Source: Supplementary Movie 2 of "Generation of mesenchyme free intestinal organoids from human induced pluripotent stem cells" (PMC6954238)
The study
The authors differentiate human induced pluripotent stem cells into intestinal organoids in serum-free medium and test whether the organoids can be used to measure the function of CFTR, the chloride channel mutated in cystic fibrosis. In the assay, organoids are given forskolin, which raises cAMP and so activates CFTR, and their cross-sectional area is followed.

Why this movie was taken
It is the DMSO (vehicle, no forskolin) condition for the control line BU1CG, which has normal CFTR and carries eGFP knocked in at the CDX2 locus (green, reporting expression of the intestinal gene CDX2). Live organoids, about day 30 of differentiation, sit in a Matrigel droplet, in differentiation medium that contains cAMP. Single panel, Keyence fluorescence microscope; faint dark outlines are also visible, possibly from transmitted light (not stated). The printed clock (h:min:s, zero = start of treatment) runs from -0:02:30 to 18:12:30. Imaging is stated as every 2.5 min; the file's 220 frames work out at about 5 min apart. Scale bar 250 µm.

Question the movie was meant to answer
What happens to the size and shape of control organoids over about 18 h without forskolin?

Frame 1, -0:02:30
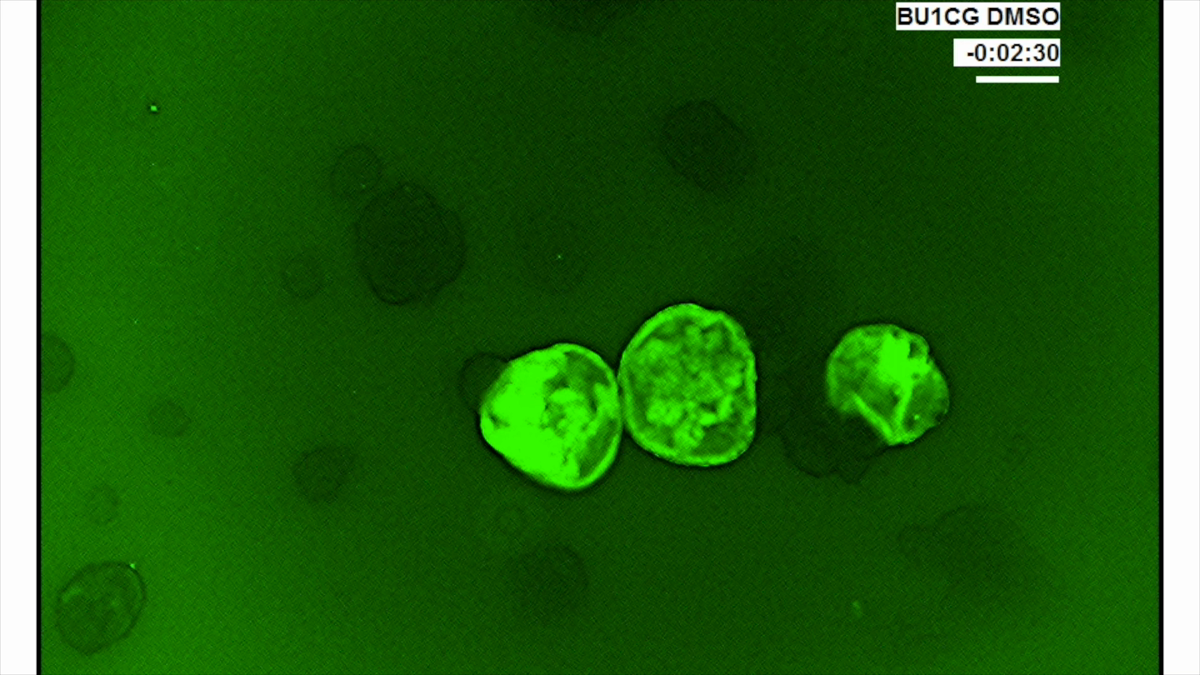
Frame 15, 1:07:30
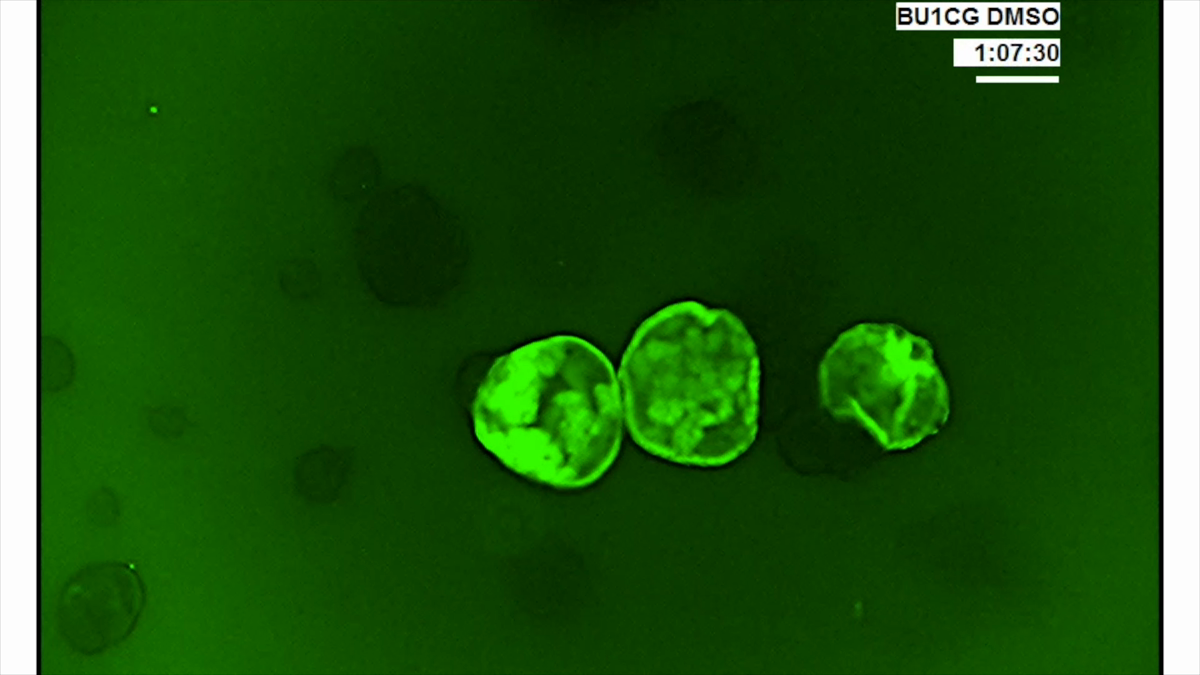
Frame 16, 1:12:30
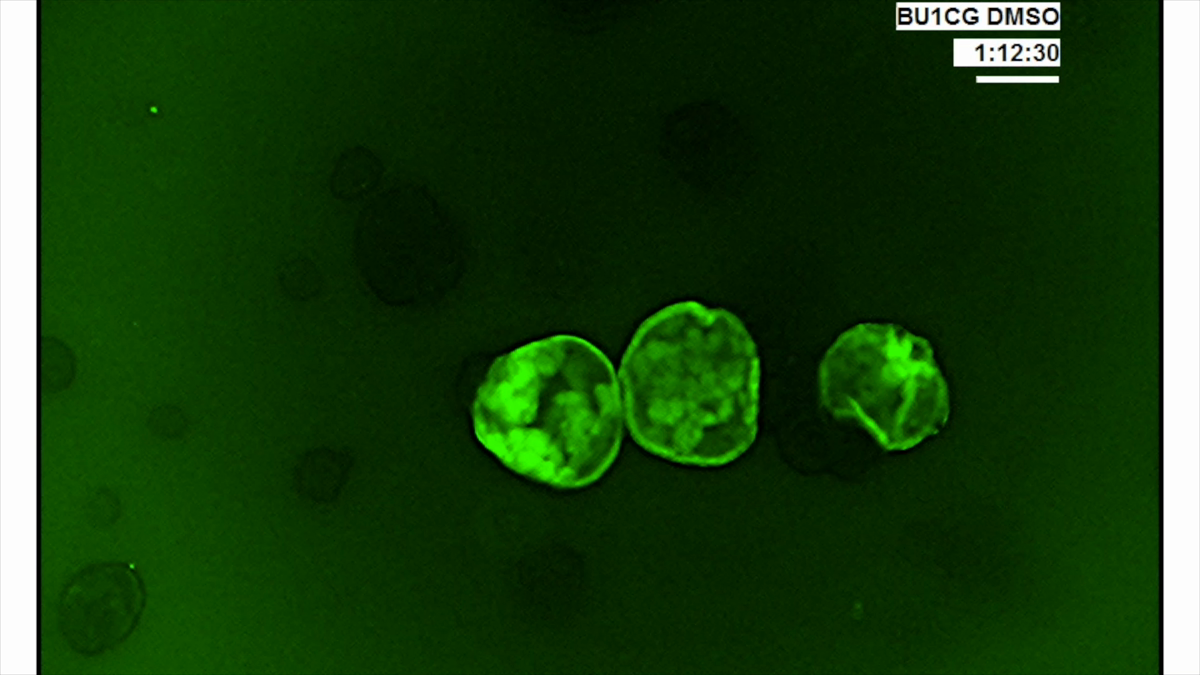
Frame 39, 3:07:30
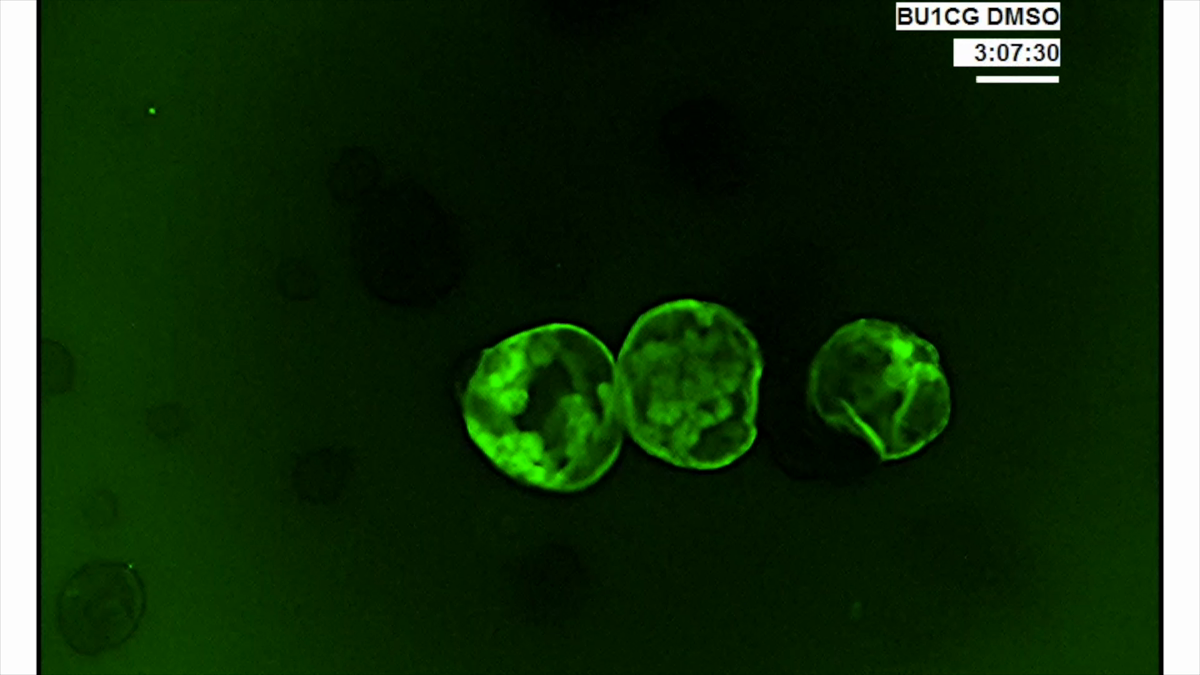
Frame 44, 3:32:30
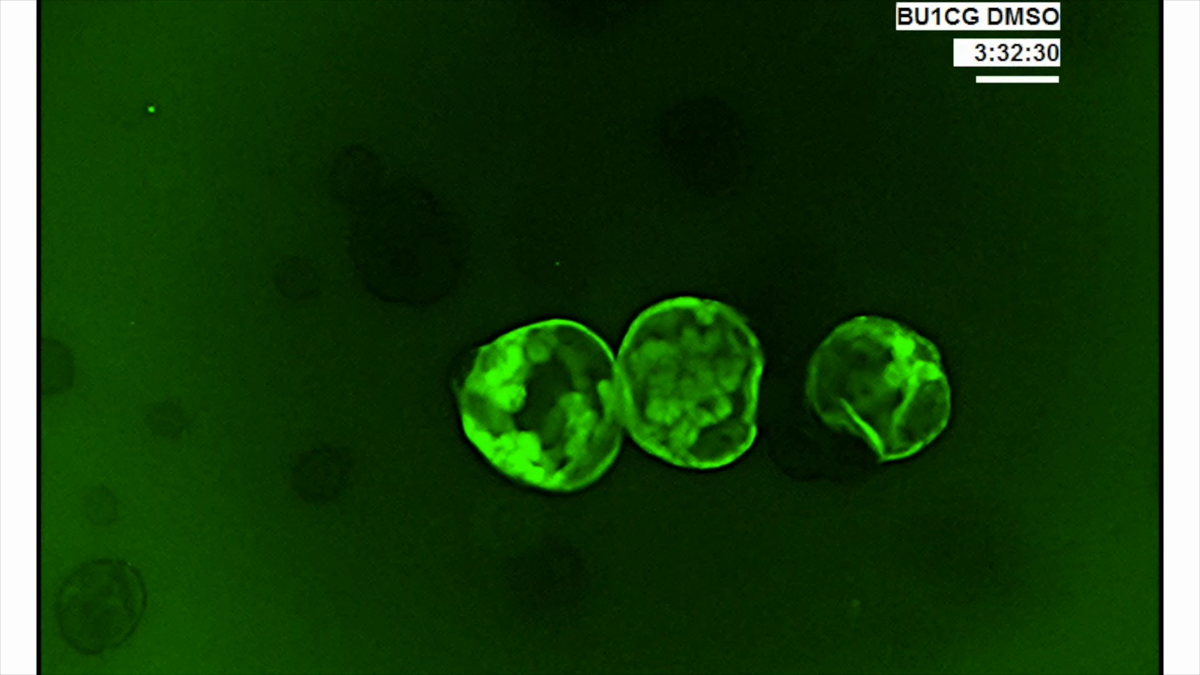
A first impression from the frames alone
Near-constant flow per wall area implies that flow per cell rose as the sac stretched. Frames: the left sac widens from roughly 440 to 700 µm in about 12 h, so its radius grows almost linearly (about 10-11 µm/h), then at about 6 µm/h in the last hours. Geometry: a linear radius means a roughly constant flux per surface (about 1 µl/cm²/h), so total volume flow must scale with surface. Treated as a sphere, it rises from very roughly 6-7 nl/h to 16 nl/h by 12 h, then falls. Inference: human epithelial cells are unlikely to double fast enough in this time, so each cell either delivers more fluid when stretched, or folded clumps add apical membrane to the lumen as they open. A fixed secretory output per cell would make radius growth slow down from the start. The notes give the flux but not this consequence.

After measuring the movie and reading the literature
Stretch-driven secretion in swelling mini-guts remains unproven
In 2 of 2 folded mini-guts that could be followed, estimated fluid inflow rose as they swelled for about 12 hours and then levelled or fell, but depth and cell number are unseen, so the movie cannot say whether each cell secreted more.

What is missing comes first. Saying that each cell secretes more needs a 3D volume, a cell count and a blocker of stretch-sensitive channels or CFTR. One widefield plane offers none of these, so flow per cell is untested.

What is seen is simple. The left organoid begins as an angular body packed with clumps and opens into a round sac. Its contour was followed in all 220 frames: diameter 435 µm at the start, 722 at 12 h, 817 at the end, with a free-side circle fit agreeing within about 13 µm. Radius grows at about 10-13 µm/h to 12-13 h, then at 6-8. The first reader's numbers hold, including sphere-based flow from about 7-8 to 16-17 nl/h.

Flow tracks surface only for part of the movie. In 2 of 2 organoids that could be tracked it rises to about 12-13 h and then levels or falls while the surface still grows. The exponent of flow on area in the left sac is 0.83 (0.56-1.00) over 0-12 h but -0.2 (-0.7 to 0.3) over 5-18 h. Most of the left sac's rise is in the first six hours, when it is least spherical. One constant flow of about 15 nl/h would fit it if its starting volume was 0.4-0.5 of the sphere value. This is a strong demand, and it cannot be the whole story: the middle organoid's flow still rises from 5 to 12 h, and the left sac's height gives the same sign.

The forskolin movie speaks against a general stretch effect. Of three smooth sacs, two informative ones show falling flow as they widen, and the third is uninformative. But that movie has a different drug, which may already drive secretion fully, and two sacs press on neighbours. In the movie labelled RC-204 DMSO, solid bodies grew little, which fits CFTR dependence without testing it.

The most likely account, at about 60%, is ordinary cAMP-driven swelling with a ramp from shape, slow onset in fresh cAMP medium and opening folds, in unknown proportions. The authors already attribute DMSO swelling of wild-type organoids to cAMP in the medium. The paper plots forskolin area only. The nearest method paper that I opened warns that volume from one cross-section needs regularly shaped organoids. My search was limited.

Verdict: the expansion is real and the sphere arithmetic right up to 12 h in two organoids; a rise per cell cannot be told from this movie. Light-sheet volume with nuclear counts over the first 12 h would decide.

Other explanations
1. Stretch raises secretion per cell: ~12%. For: flow rises with area to ~12 h in 2 of 2 usable organoids. Against: it then levels or falls while area still grows (2 of 2); smooth sacs A and C fall. Untested: no cell count, no blocker; the smooth sacs had forskolin, which may already saturate secretion.
2. Fold opening adds apical membrane, as the main cause: ~25% (inside the 60%). For: clumps open; smooth sacs lack the ramp. Against: the middle organoid keeps visible clumps to the end although its flow had already fallen; exposed area not measured.
3. Constant flux per wall area, with late limit by tension, Matrigel or the touching neighbour: ~20%. For: near-linear radius to 12 h and b interval reaching 1.0. Against: smooth sacs do not do this. This describes the flow and does not by itself require more flow per cell if apical area per cell grows.
4. Cell division: ~5%; unlikely to double cells in 5 h (established knowledge); nuclei not visible.
5. Tracking or display artefact: ~3% for expansion itself (area, arc, width, height agree); individual flow windows are within edge and focus error.

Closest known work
Nearest: PMC6954238, the source (opened): same organoids, baseline swelling in cAMP medium, forskolin area curves. What is left as new is only a sphere-based flow curve for two DMSO organoids.
PMC5101536 (opened in passages): human intestinal organoid area as index of secreted fluid; limits quantification to regularly shaped organoids because volume is inferred from one cross-section, the same caveat as here; 30 min only.
PMC10937908 (opened in passages): area-based CFTR swelling; no flow per wall or cell seen.
PMC10997591 (opened in passages): ion influx draws water and inflates cysts against cytoskeletal tension; electric field, different question.
PMC12238380, PMC11269295 (opened in passages): lumen growth by pumping, swelling rates; no stretch-dependent flow per cell seen.
PMC13369021 (abstract opening only): pump-leak model of an epithelial vesicle.

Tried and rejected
Rejected by my own data: a clean plateau from 5 h. Over 5-18 h constant flow fits better (left area 1.4 v 4.2 µm, free arc 1.2 v 3.6, middle 1.7 v 2.8), but over 5-12 h the left height and the middle organoid prefer linear radius, so the long fit averages a rise and a fall. Left height exponent over 6-18 h is 0.41 (-0.46 to 0.91). First contour run mis-seeded two organoids and was discarded. Right organoid excluded (contour jumps near 4.5 and 16 h). Total GFP as cell-number proxy rejected: saturation, drifting background. Sac D (tracking failed) and first 1.5-2 h of sacs A-C (possible contour settling) not used; including them b is still negative. Sac B over 2-12 h gives b = 0.9 (-2.5 to 3.7): uninformative. Sacs B and C press on neighbours, which may lower their growth. Movies 3-5 were not measured.

